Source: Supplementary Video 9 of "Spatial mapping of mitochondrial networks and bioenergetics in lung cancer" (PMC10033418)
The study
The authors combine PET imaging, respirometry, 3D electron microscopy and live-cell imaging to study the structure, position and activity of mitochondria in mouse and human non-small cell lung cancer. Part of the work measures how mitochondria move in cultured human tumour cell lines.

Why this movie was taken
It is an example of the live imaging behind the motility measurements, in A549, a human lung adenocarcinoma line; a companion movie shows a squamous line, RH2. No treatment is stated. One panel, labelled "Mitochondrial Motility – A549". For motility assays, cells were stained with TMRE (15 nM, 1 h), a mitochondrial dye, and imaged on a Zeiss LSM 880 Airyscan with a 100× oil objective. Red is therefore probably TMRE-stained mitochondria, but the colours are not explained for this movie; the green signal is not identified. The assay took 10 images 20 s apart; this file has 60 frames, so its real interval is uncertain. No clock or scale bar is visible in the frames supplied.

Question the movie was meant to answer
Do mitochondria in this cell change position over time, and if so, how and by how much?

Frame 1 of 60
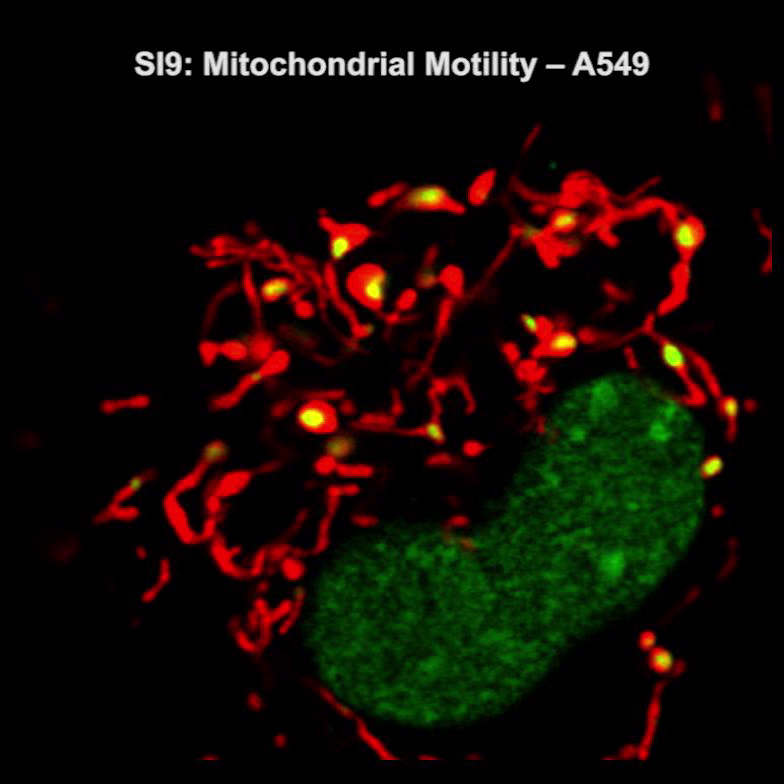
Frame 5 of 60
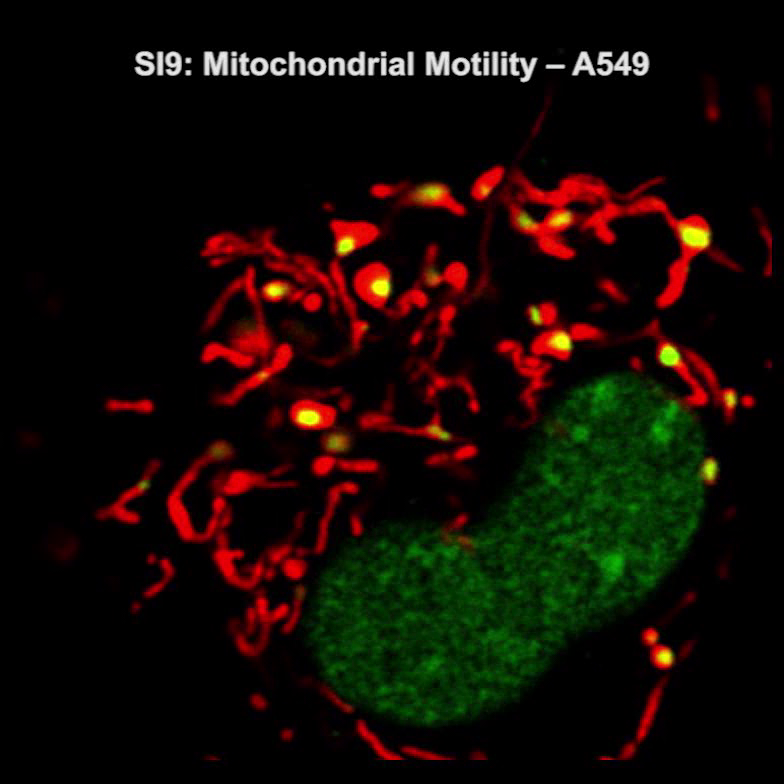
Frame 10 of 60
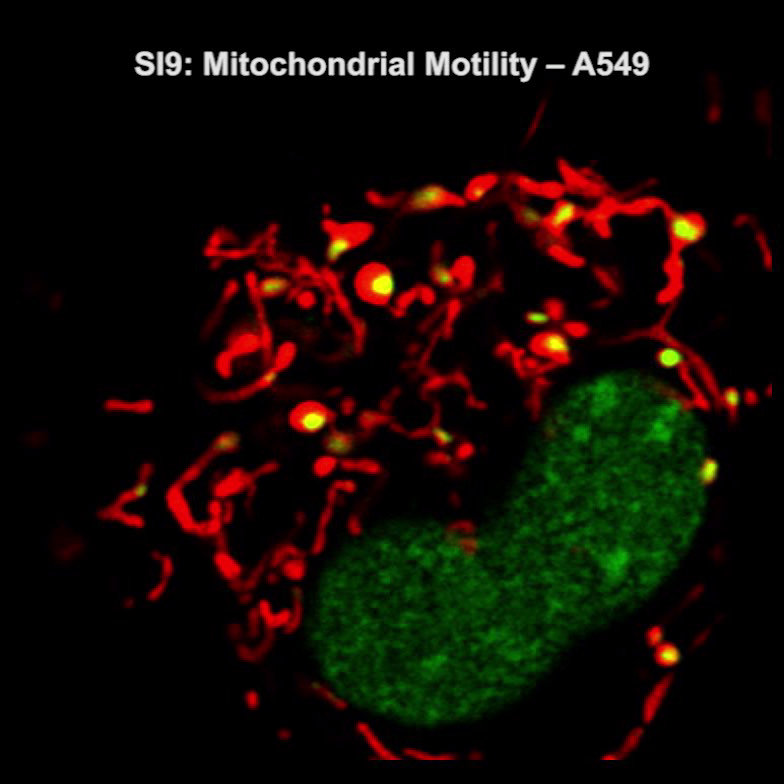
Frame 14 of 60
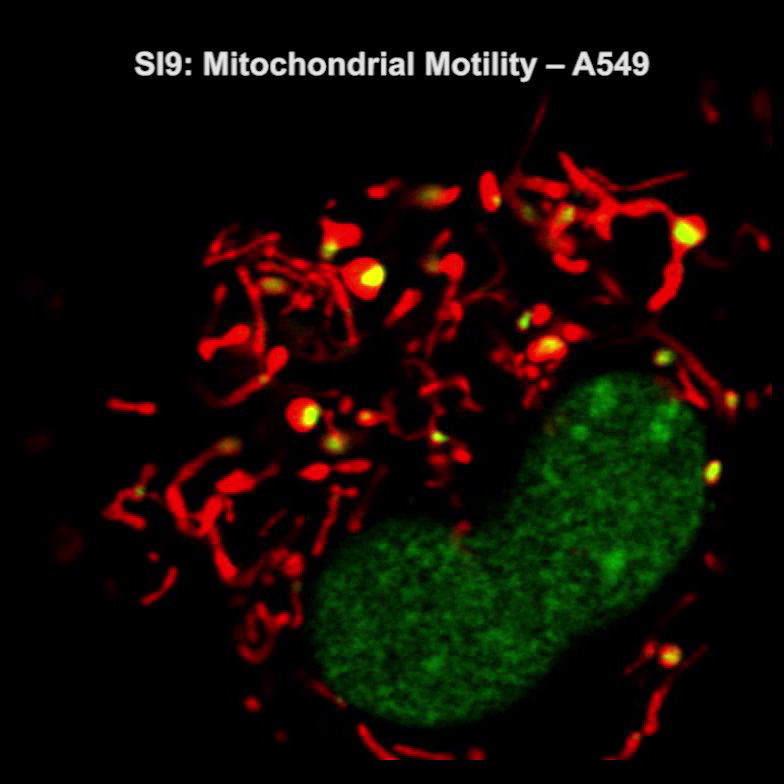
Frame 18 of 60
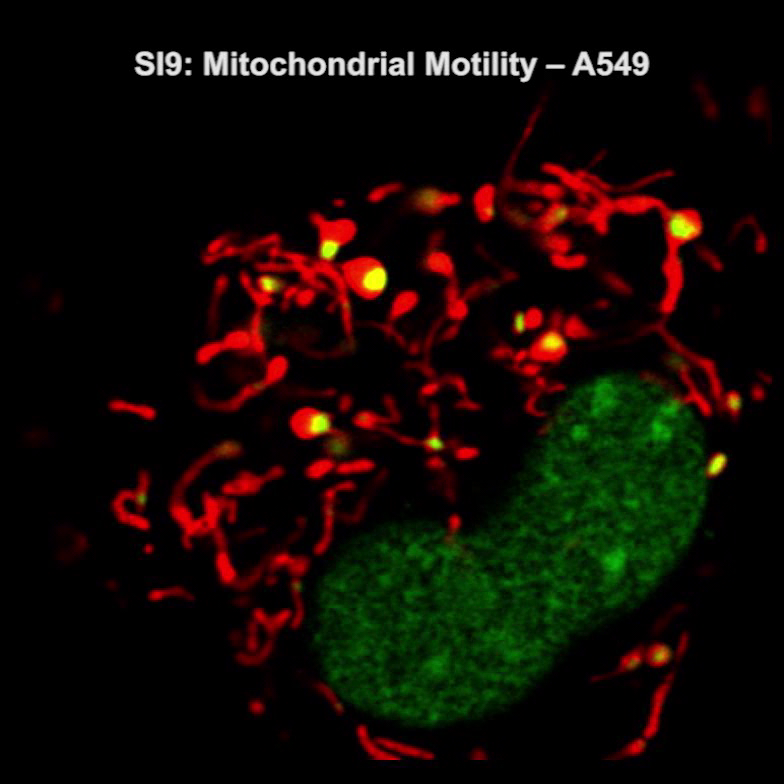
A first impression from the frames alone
A compact, TMRE-poor spot keeps reorienting but never leaves its TMRE-stained partner. The frames show a small elongated spot of the second label with little TMRE of its own. It turns from upright to flat (about 6-12), upright (14-21), flat (22-27), briefly round (28), flat above its partner (29-39), then tilted in changing directions to the end. It stays against the same small TMRE-stained body throughout. Other spots mostly sit inside strong TMRE signal. Inference: it could be a depolarised, DNA-containing mitochondrial daughter still tethered to a polarised one, a nucleoid in a protruding compartment, or a lysosome at a stable mitochondrial contact. Persistent attachment with free rotation suggests a small hinge-like contact rather than a shared rigid body.

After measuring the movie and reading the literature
Green-rich mitochondrial spot slides around a neighbour
In one lung cancer cell, one tiny spot rich in an unidentified green stain keeps turning and shifting around the edge of a neighbouring mitochondrion without moving away, but it also carries the red mitochondrial dye and is most simply a small mitochondrion filled with the green-stained material.

What cannot be tested comes first. The green dye is not named in the Methods or Reporting Summary, there is one optical plane, and nothing marks DNA, lysosomes or membrane contact. Everything below concerns one spot in one cell.

The first reader saw a small elongated green spot that keeps turning beside a red mitochondrial body. It is there in 60 of 60 frames. Its orientation follows the described sequence, changing by a median 10.7 degrees per frame against about 1.2 degrees of uncertainty. It turns faster than all 11 tracked green bodies of similar elongation in the two movies, although rounder bodies turn as much.

It also stays close. With a bright-red mask the partner is the nearest red body in every frame, with an edge gap of at most 5.8 pixels, though by peak distance another red body is slightly nearer in frames 43-44. Free random motion would stay that close in under 1% of runs, but this ignores crowding; 3 of 9 real pairs stayed together for 20 frames and none could be followed for longer. The two bodies' steps correlate only weakly. Proximity is shown; attachment is not.

Two parts of the reading fail. The spot is not empty of mitochondrial dye: core red is 76-176, against about 12 in bright nuclear green, and it persists far from the partner. A red fringe shows at its outer end. It is merely dimmer in red than most other spots, and why is untested. Nor is there a fixed hinge: the spot moves from the partner's left to its top and upper right, touching with its end, its flank, then its end again. Whether the two are joined depends on the threshold, from 60 of 60 frames to 23 of 60.

In the RH2 movie 14 of 23 green bodies are as dim in red, so that appearance is common to this staining. None of seven elongated RH2 bodies turned as fast.

Best explanation: a small mitochondrion rich in green-stained material, probably clustered mtDNA, sliding against another. DNA dyes give such a pattern (PMC4463621, PMC6143240), and A549 is known for clustered nucleoids in swollen mitochondria (PMC7993880). A lysosome at a contact, a depolarised daughter, or a protrusion remain possible.

The source paper reports population displacement only; its A549 overlay has no green-stain channel. What is left as new is the motion of one object, so interest is low.

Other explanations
(1) Depolarised, DNA-containing daughter tethered to a polarised mitochondrion, about 10%. For: lowest R/G of the tracked A549 spots; long proximity. Against: red persists above crosstalk; no fission seen; no bridge resolved; if the dye was SYBR Gold it needs potential to load (PMC6143240). (2) Lysosome or other body at a mitochondrial contact, about 15%. For: free, fast turning and sliding suit a separate body. Against: red fringe and core; dim green-only puncta nearby (frames 38-60) look different. (3) Nucleoid in a protrusion of the partner itself, about 8%. For: nearest body in 60 of 60 frames. Against: travels round roughly 188 degrees of bearing, and a dip separates the two in many frames. (4) Unrelated neighbours kept together by crowding or projection, about 7% as a full account. For: 3 of 9 real pairs stay close for 20 frames; weak step correlation. A fixed hinge came out against: contact shifts from end (23-27) to flank (29-45) to end (57), and the long axis is over 60 degrees from the joining line in 34 of 60 frames and under 30 in 11.

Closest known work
Nearest, opened: PMC7993880. Same: A549, swollen mitochondria with clustered nucleoids, stable over 4 h, relative TMRM about 20% lower, rare depolarised bulbs. Left as new: one small green-rich body turning and sliding beside one partner, not described in the passages read. PMC6143240 (opened in part): SYBR Gold labels nucleoids in live cells, needs membrane potential; nucleoid tracks, no orientation in the passages read. PMC4463621 (opened in part): PicoGreen marks nucleus and nucleoids live. Abstracts only: PMC7478960, nucleoids carried by mitochondrial tubulation; PMC10998583, fission giving fragments with or without mtDNA; PMC5670236, dynamic lysosome-mitochondrion interactions.

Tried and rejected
Drift too small. Threshold noise about 1.2 degrees. Green-to-red crosstalk about 0.09, too small; partner spill does not account for red at the largest distances. Fixed hinge rejected. Red bridge not resolved: at 11 px from the partner's centre, red is 126 towards the spot and 72-115 elsewhere, an excess the spot's own red can explain. My first statement that the turning was ordinary was withdrawn: 0 of 11 bodies of similar elongation turn as fast. Red loss: whole-field red falls 19.6 to 15.5 and spot red 144 to 107, while the partner stays at 233-237 near the display ceiling, so their potentials cannot be compared. Real-pair null failed beyond 20 frames. Part of a check crashed and was rerun. A check linked the spot in only 49 of 60 frames because of the large step at 45-46. Low-R/G search was swamped by nuclear speckle.

